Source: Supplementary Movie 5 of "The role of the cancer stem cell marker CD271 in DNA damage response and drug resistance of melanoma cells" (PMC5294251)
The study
The authors compare the human melanoma line MeWo with derivatives selected for resistance to chemotherapy drugs, and test what the cell-surface receptor CD271 does in DNA repair, drug response and cell migration.

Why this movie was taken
It belongs to a scratch-wound assay on drug-resistant MeWo cells. Movies 5 and 6 are cited together for the vindesine-resistant and fotemustine-resistant lines; from the order in the text this one is probably the vindesine-resistant line, but the file is not labelled. A dense cell layer was scratched with a pin and imaged in an Incucyte ZOOM at 10x, nominally every 2 h for 2 days. Single panel, transmitted-light view with software colour overlays: for the same assay elsewhere in the paper, yellow is the wound area and blue the migration front. The green tint at the left and right edges is not explained. Printed clock: day 0, 0:00 to day 2, 1:00. Scale bar 300 µm.

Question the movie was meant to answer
How do the cells bordering the scratch behave over two days, and does the cell-free area change?

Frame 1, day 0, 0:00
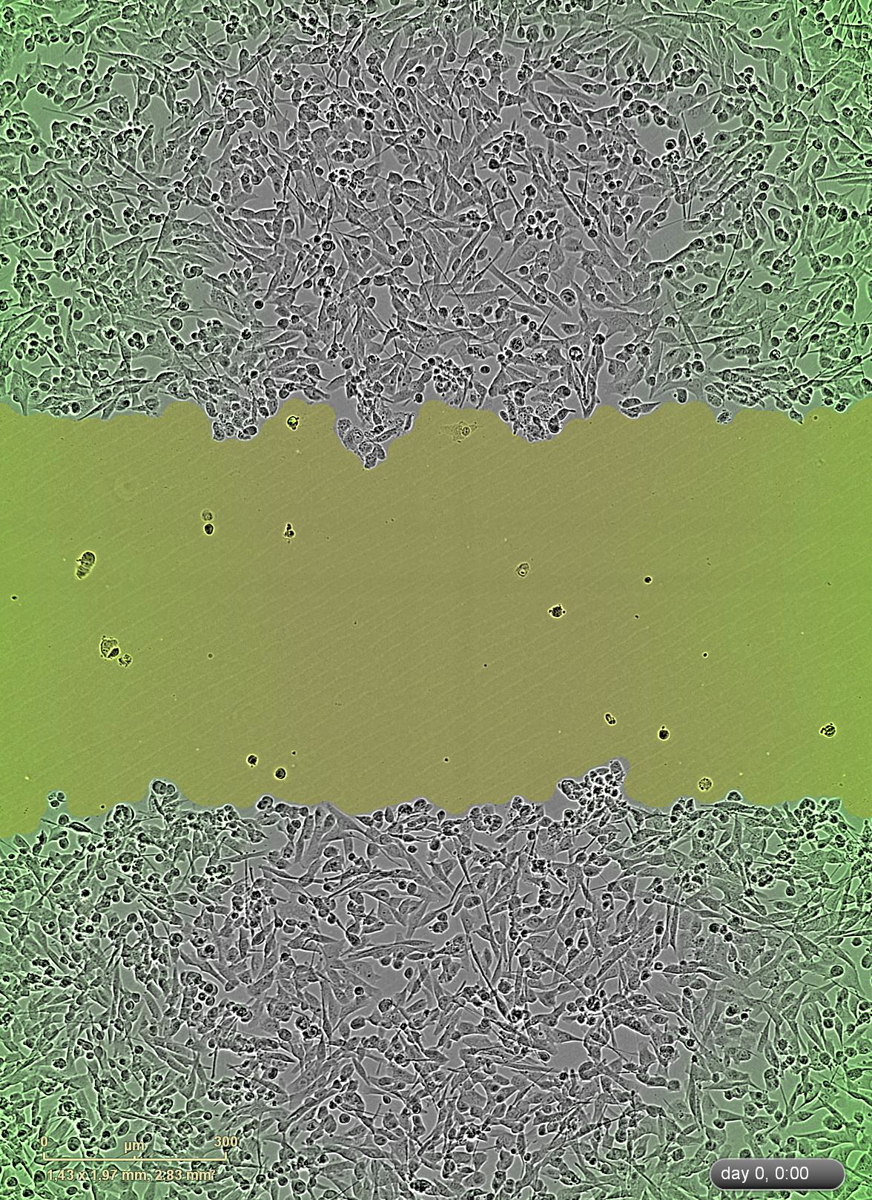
These are human melanoma cells, a drug-selected MeWo line, grown as a crowded sheet and then cut by a pin that tore away a band of cells. Melanoma cells descend from the neural crest lineage and generally move as loosely attached individuals: actin pushes a protrusion forward, integrins grip the substrate, and myosin pulls up the rear. A scratch removes neighbours on one side, giving border cells free substrate and releasing them from contact inhibition. The gap can then shrink by migration, by division crowding cells outward, or by both, and over two days the assay alone cannot fully separate them. The paper asks how resistance and CD271 affect this behaviour, but nothing here reports CD271 itself.

At time zero the wound is fresh, roughly 630 µm across. Behind both borders, spindle-shaped and polygonal cells lie in no common direction, so the sheet has not yet polarised toward the gap. Many rounded cells sit among them, which could be mitotic, loosely attached or dying. The border cells are mostly compact, and several form clumps jutting into the gap, probably sheet pushed aside or partly peeled by the pin. The few rounded bodies inside, some of them two-lobed, are probably dislodged cells and debris; one spread cell near a border still adheres, so the exposed surface can support attachment.

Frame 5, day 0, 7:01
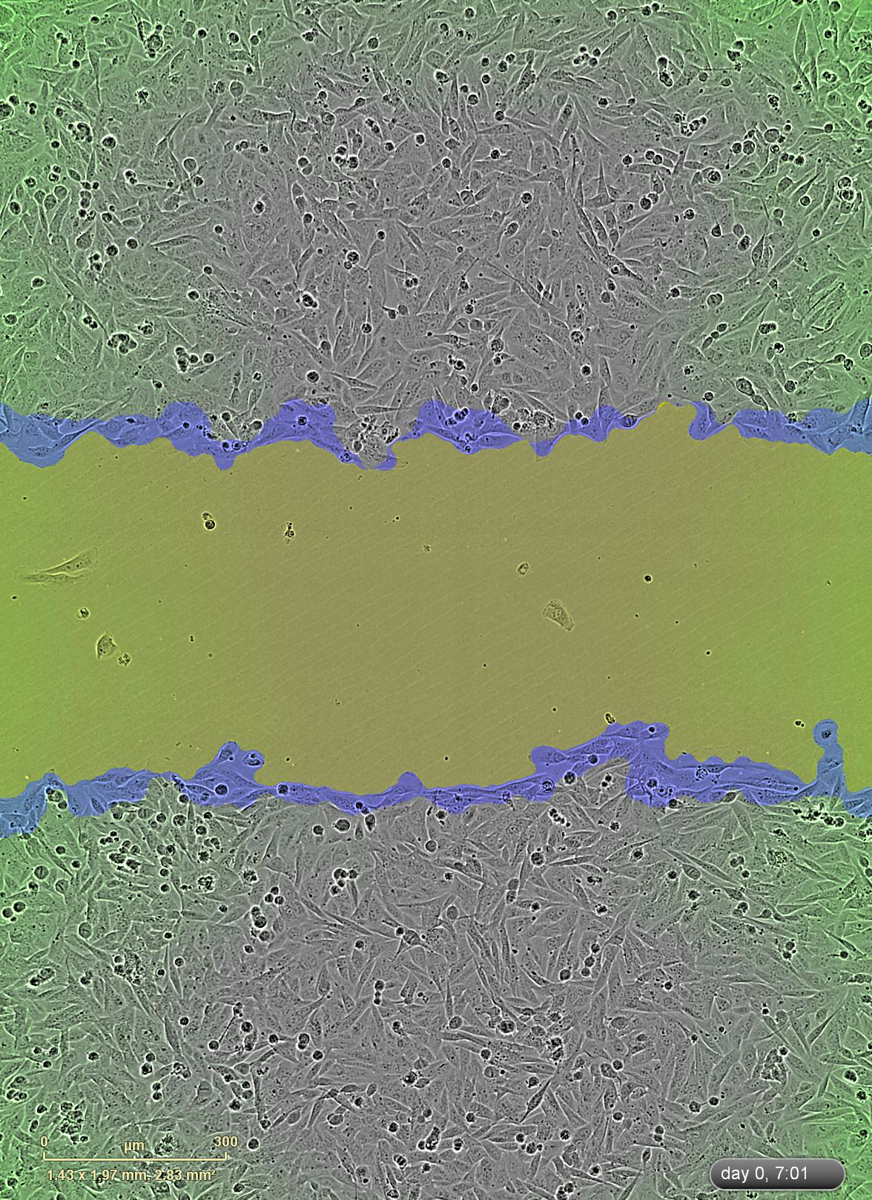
The sheet first recovers from the scratch, then its border cells begin to claim the free substrate. Within the first hour, cells throughout the layer flatten and close the small spaces between them, and the number of compact dark bodies falls by about half. Many rounded cells at time zero were therefore probably contracted by handling, although a focus change may exaggerate the contrast. Parts of both borders, mainly the clumps, pull back slightly, as expected if tension is released or loosened cells settle, while other stretches already edge forward.

The advance is general by 3 h, and by 7:01 the gap has narrowed from about 630 to 530 µm, or 7-8 µm/h per side. This is only a cell length or two, so spreading, probably by Rac-driven actin protrusion and new integrin adhesions, could explain much of it. The lower clump opens into a flat tongue. Some bodies I called dislodged cells or debris are viable: several attach and spread, and the front incorporates a few near the borders. One two-lobed body flattens and resolves into two spread cells lying side by side, either a dislodged pair or recent daughters. Deeper cells still show no common orientation.

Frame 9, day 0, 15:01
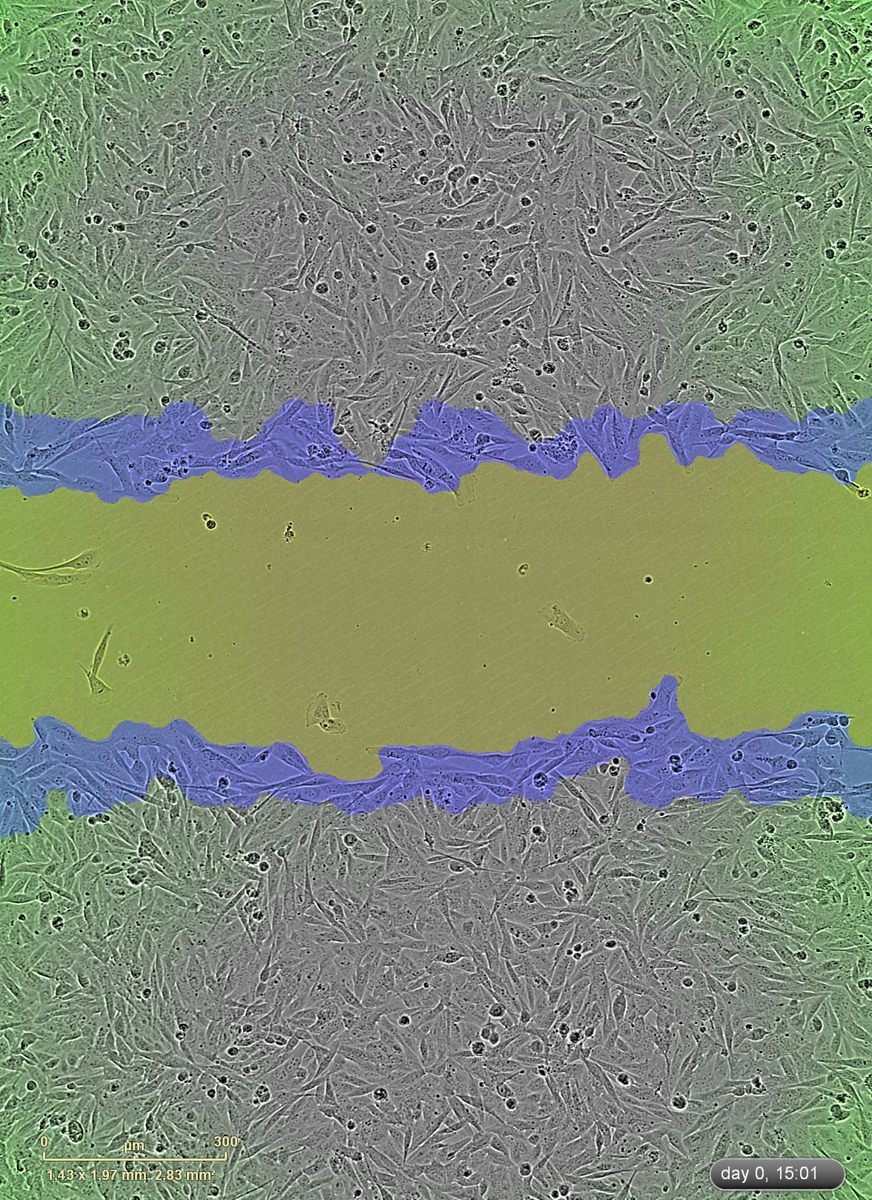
Border cells now move whole bodies into the wound, so spreading alone no longer explains the advance. Ranks of cells, with their nuclei, occupy formerly bare substrate, and the gap narrows from about 530 to 430 µm, a fairly steady 6 µm/h per side. Division may supply some of these cells.

The advance is loosely coordinated. Many lower-border cells elongate along the wound edge, while others point into it, and neighbours gradually fill in around protruding tips. Two cells break free of the lower front, crawl sideways toward each other and meet by 15 h. This suggests weak cell-cell adhesion and motility without a strong inward bias.

Open space alone does not make a cell travel: the isolated cell in mid-gap keeps a spread edge but hardly moves. A stranded body nearer the lower front stretches into a spindle and by 13:01 shows as two cells joined end to end. It was two-lobed in the first hours, so this is more likely a pair uncurling than a new division, though division between frames is not excluded. Rounded cells become fewer in the sheet, probably through respreading or loss, and deeper cells remain without a common orientation.

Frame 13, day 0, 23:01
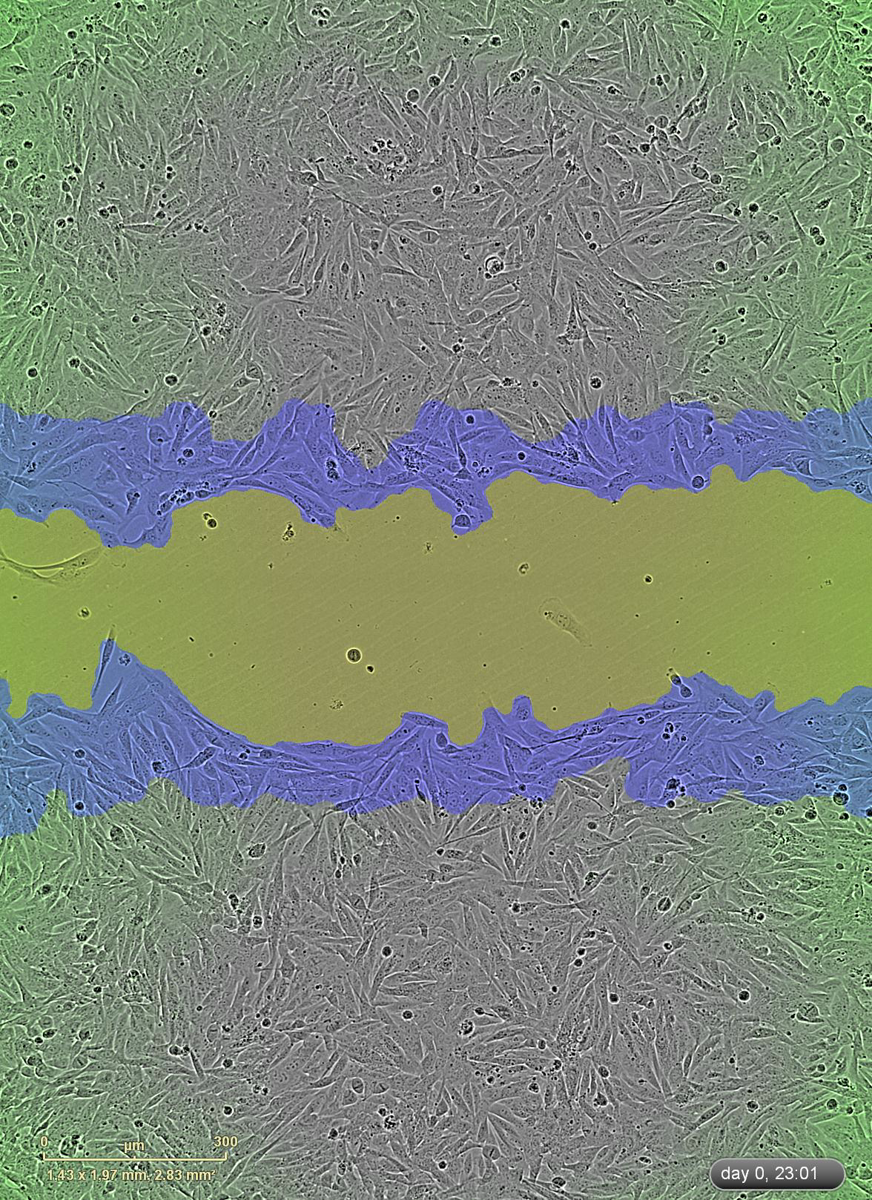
The front keeps advancing by whole-cell migration at 5-6 µm/h per side, bringing the gap from roughly 430 to 340 µm. This steadiness suggests that fresh border cells keep replacing those that pause. The lone leader projecting from the lower front stalls, rounds by 21:01 and is a tight pair by 23:01, probably two daughters still close together, while neighbours fill in beside it. Elsewhere a lower tongue grows out and takes in the stranded spindle pair, and more of its cells now point into the wound.

The two cells that met ahead of the lower front appear to part within 2 h, supporting weak adhesion. One remains in the open, alternately compact and spindle-shaped, changing its axis with little net travel, then rounds up by 23 h with a bar across its middle, probably a metaphase plate. A leader at the tip of an upper protrusion also rounds. Neither has daughters yet, but both are probably in mitosis, when cells dismantle their focal adhesions; detachment or death remains possible. The mid-gap cell stays put, still spread, so it is attached but not migrating.

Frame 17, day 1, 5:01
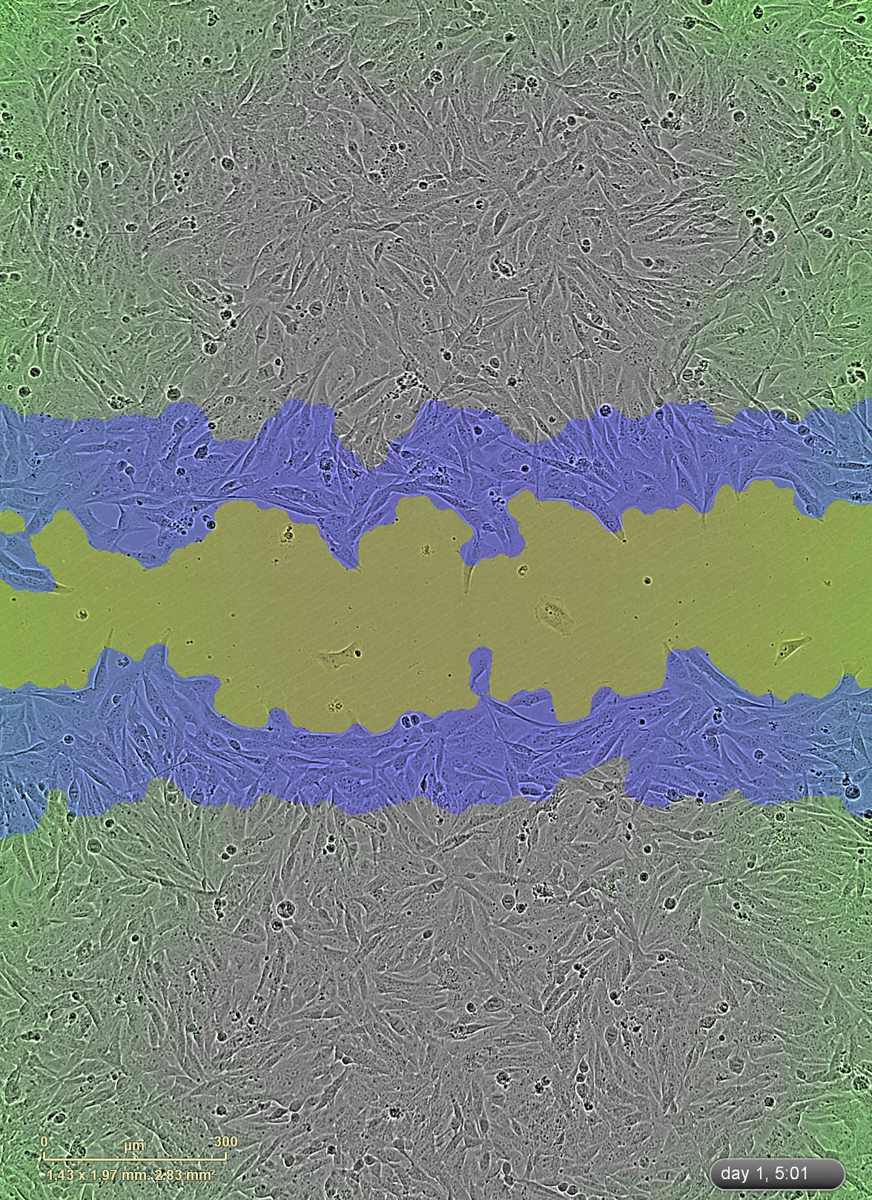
Division now clearly contributes cells to the wound, alongside migration. The rounded cell in the open was in mitosis: within an hour it becomes a pair, and the daughters flatten while still joined, then separate by 3:02. By 5:01 only one clear outline remains, so they may overlap or one may be gone. The rounded leader of the upper protrusion elongates again, probably after dividing too, and a spindle cell moves out ahead of it. A cell of the other stranded pair, beside the upper front, forms a rounded doublet at 3:02.

The stationary mid-gap cell rounds up at 1:00 with a central bar, probably a metaphase plate, yet reappears as a single spread outline and grows broader. Its daughters may be tightly apposed, or cytokinesis or chromosome segregation may have failed; the nuclei are not clear enough to tell.

Leaders also leave the lower front. The dividing leader there is gone by 0:00, when a spindle lies about 50 µm ahead, probably its two daughters in tandem; by 3:02 the front seems to have taken it back. Another leader crawls free by 5:01. Both fronts advance more unevenly, at about 5 µm/h per side, leaving roughly 280 µm. Tips from opposite borders come within about 100 µm while neighbouring stretches lag, consistent with individual leaders and weak cohesion.

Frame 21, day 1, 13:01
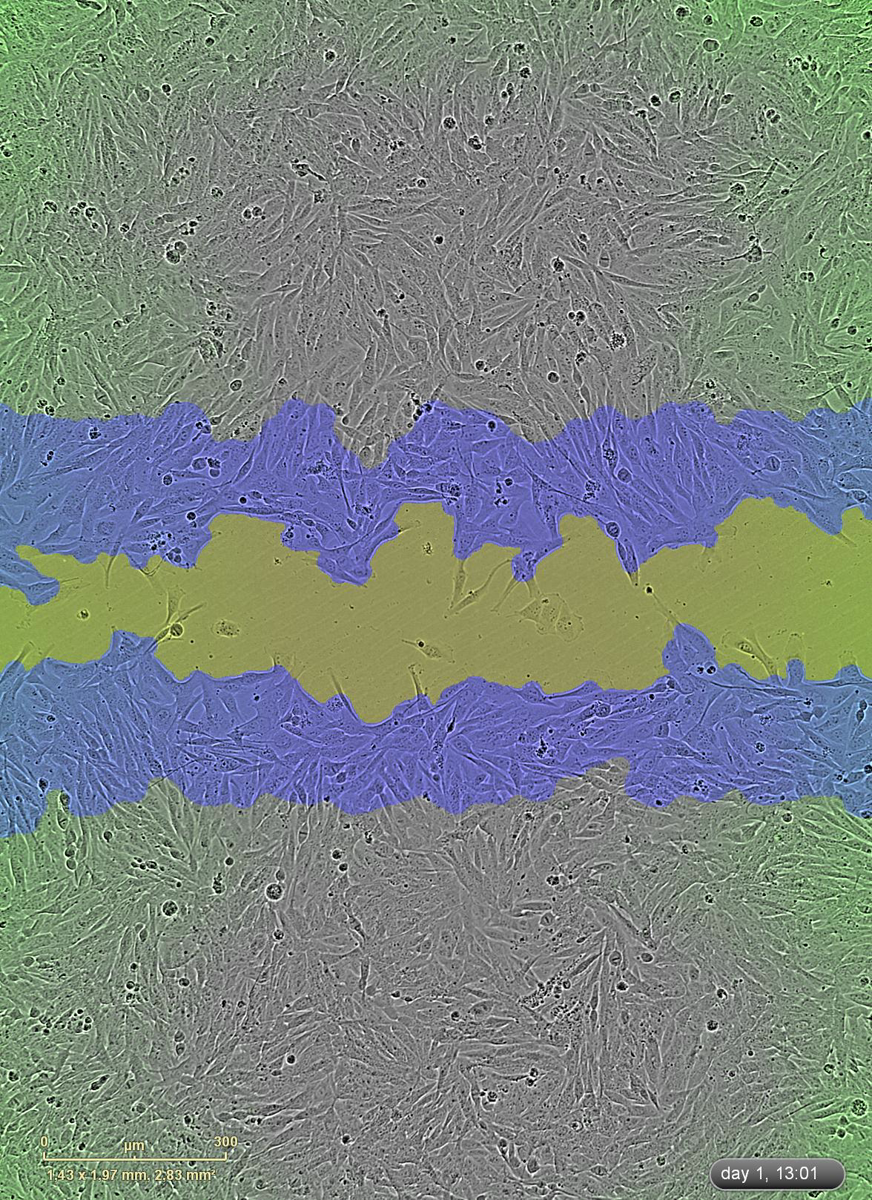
The fronts are slowing while leaders increasingly move off alone. The gap narrows from about 280 to 215 µm, or 4 µm/h per side, although the software still counts most scouts as open wound. One low stretch of the lower front barely advances as its neighbours fill in. Just behind the upper border, cells now tend weakly to lie toward the wound, while deeper cells do not.

The mid-gap cell did divide. A cell leaves the lower front, crosses bare substrate and contacts it by 11:01, when two nuclei can already be made out inside its broad outline. Two hours later the site holds three cells with boundaries between them, most simply the newcomer beside two daughters that had stayed tightly apposed. Upper leaders elongate toward them, trailing thin processes, probably because rear adhesions release slowly.

The daughters of the division in the open were evidently overlapping at 5:01, not lost: two cells are clear by 7:01, joined by a thin strand, and then crawl apart along the wound, ending about 330 µm apart. One seems to touch the lower front at 11:01 and leave again. The one that can be followed throughout averages roughly 20 µm/h, so slow closure probably reflects poor directional bias more than poor motility. Division continues at the fronts: a lower leader reaching toward an upper process rounds at 13:01 with a clear plate.

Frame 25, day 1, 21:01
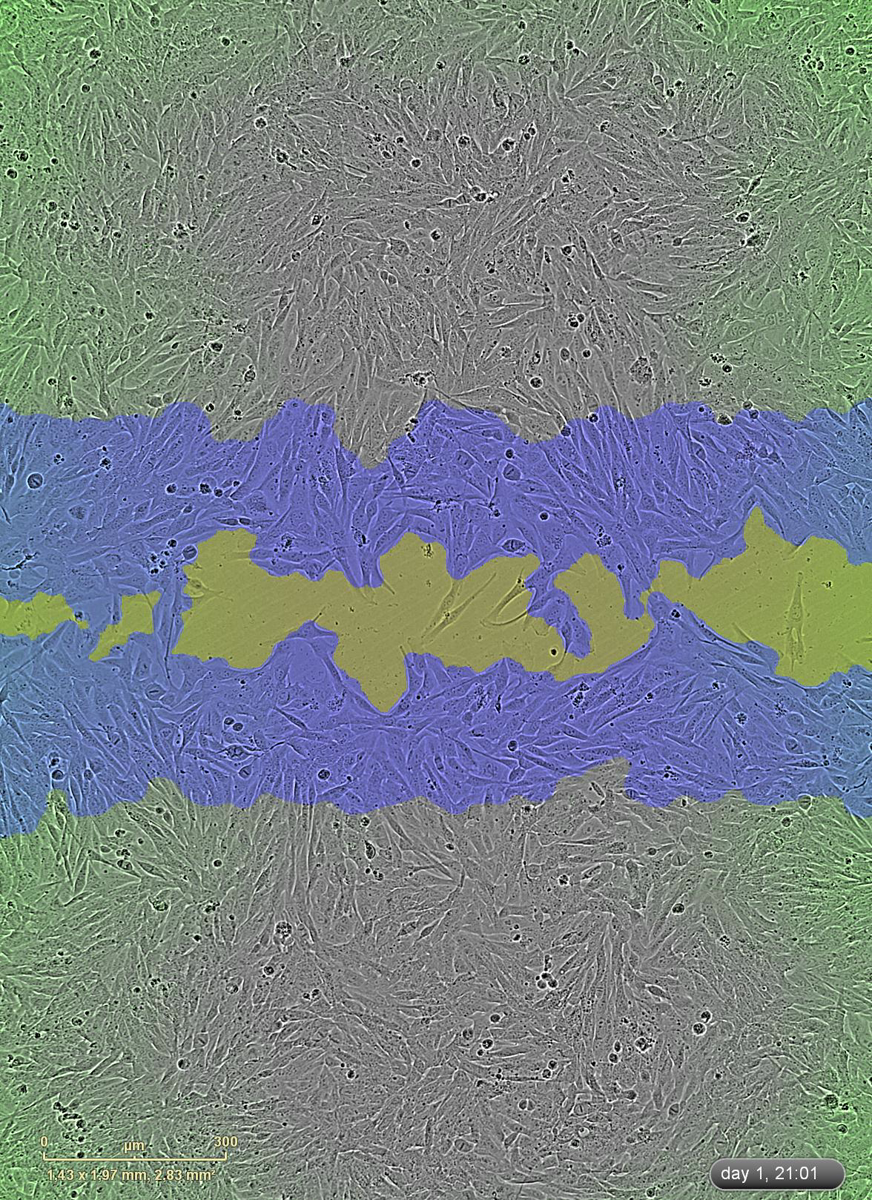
The wound now closes by bridging: leaders from opposite fronts meet and divide the remaining space into pockets. The first link forms by 15:01, where the lower leader seen in mitosis has reached the upper front, and it thickens into a bridge by 17:01; another forms by 21:01. A third pair of tips is joined from 15:01 by a thin process, and their bodies are almost touching at 21:01, so a slender contact can come hours before cell bodies meet. The mean gap falls from about 215 to 130 µm, roughly 5 µm/h per side, so the earlier slowing did not persist, although part of the gain comes from the software now counting cells once scored as open wound.

The mid-gap cells behave as individuals: one separates by 19:01, and an upper leader reaches the others. By 21:01 a chain of cells hangs from the upper front, touching the lower one at most by a thin process, so even the stationary cell's site helps bridging.

One earlier daughter touches the lower front at 15:01, leaves, and crawls about 150 µm along the wound by 19:01. At 21:01 it no longer stands alone and has probably joined this chain. Contact therefore need not hold a cell, consistent with weak adhesion or with repulsion on contact. Two cells in tandem also leave the lower front for the right-hand pocket. A deep notch in the lower front still barely advances while its flanks grow.

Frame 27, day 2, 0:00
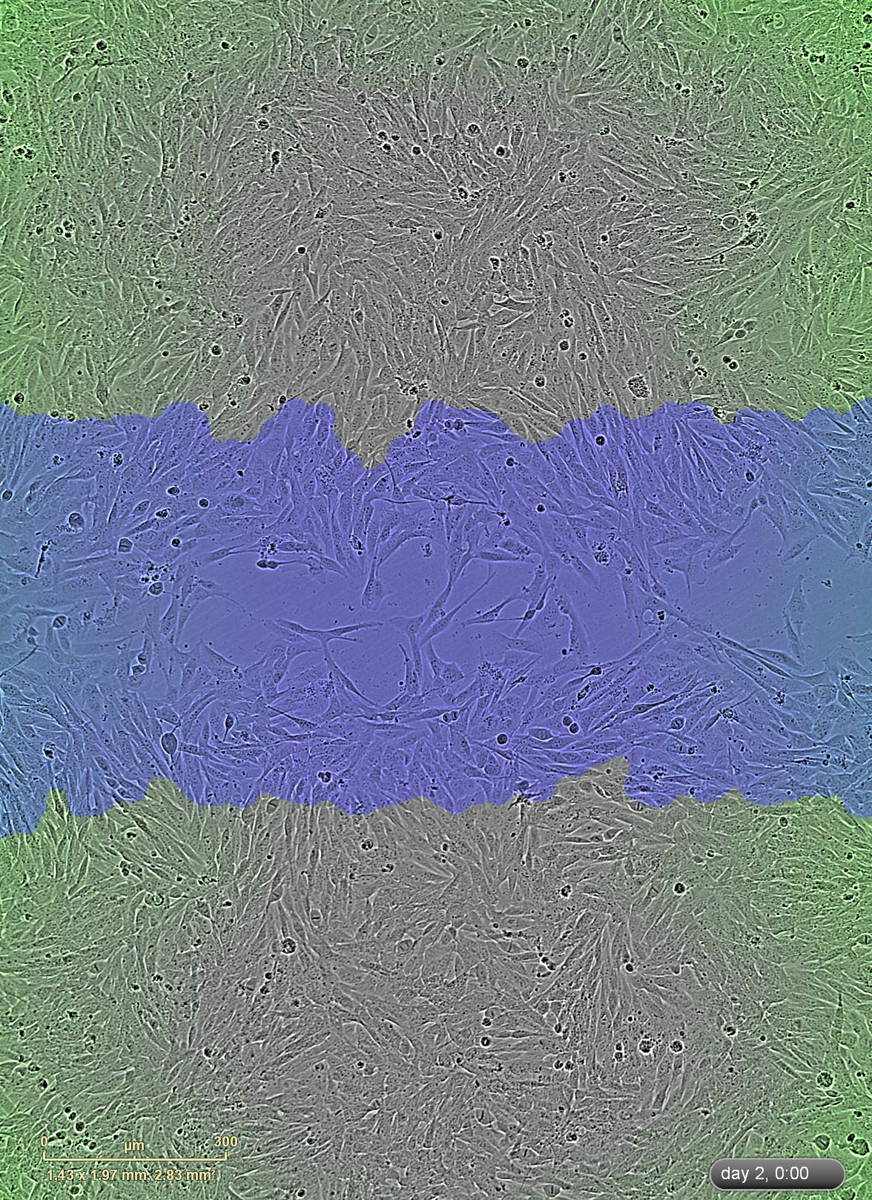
The fronts keep joining through chains of thin cells, but the wound is not closed. By 23:01 three more links span it: the chain at the mid-gap site reaches the lower front, the tips long joined by a thin process merge their cell bodies, and lower leaders stretch up to meet spindle cells that were already hanging from an upper tip. The cells therefore stop facing one wide gap, now averaging about 105 µm, and border several pockets, which shrink modestly.

At 0:00 the software no longer scores any wound, yet bare substrate is still visible on both sides of the central bridge. No cell layer could fill that much within an hour, so this is a segmentation failure, not sudden healing.

In that last hour a cell beside the lower notch becomes long and branched, reaching sideways across open substrate, while the notch behind it stays bare. The bridging cells are slender and single-file, consistent with individual, weakly cohesive migration. The links seen earlier persist, so contacts between fronts are probably more lasting than those of lone scouts.

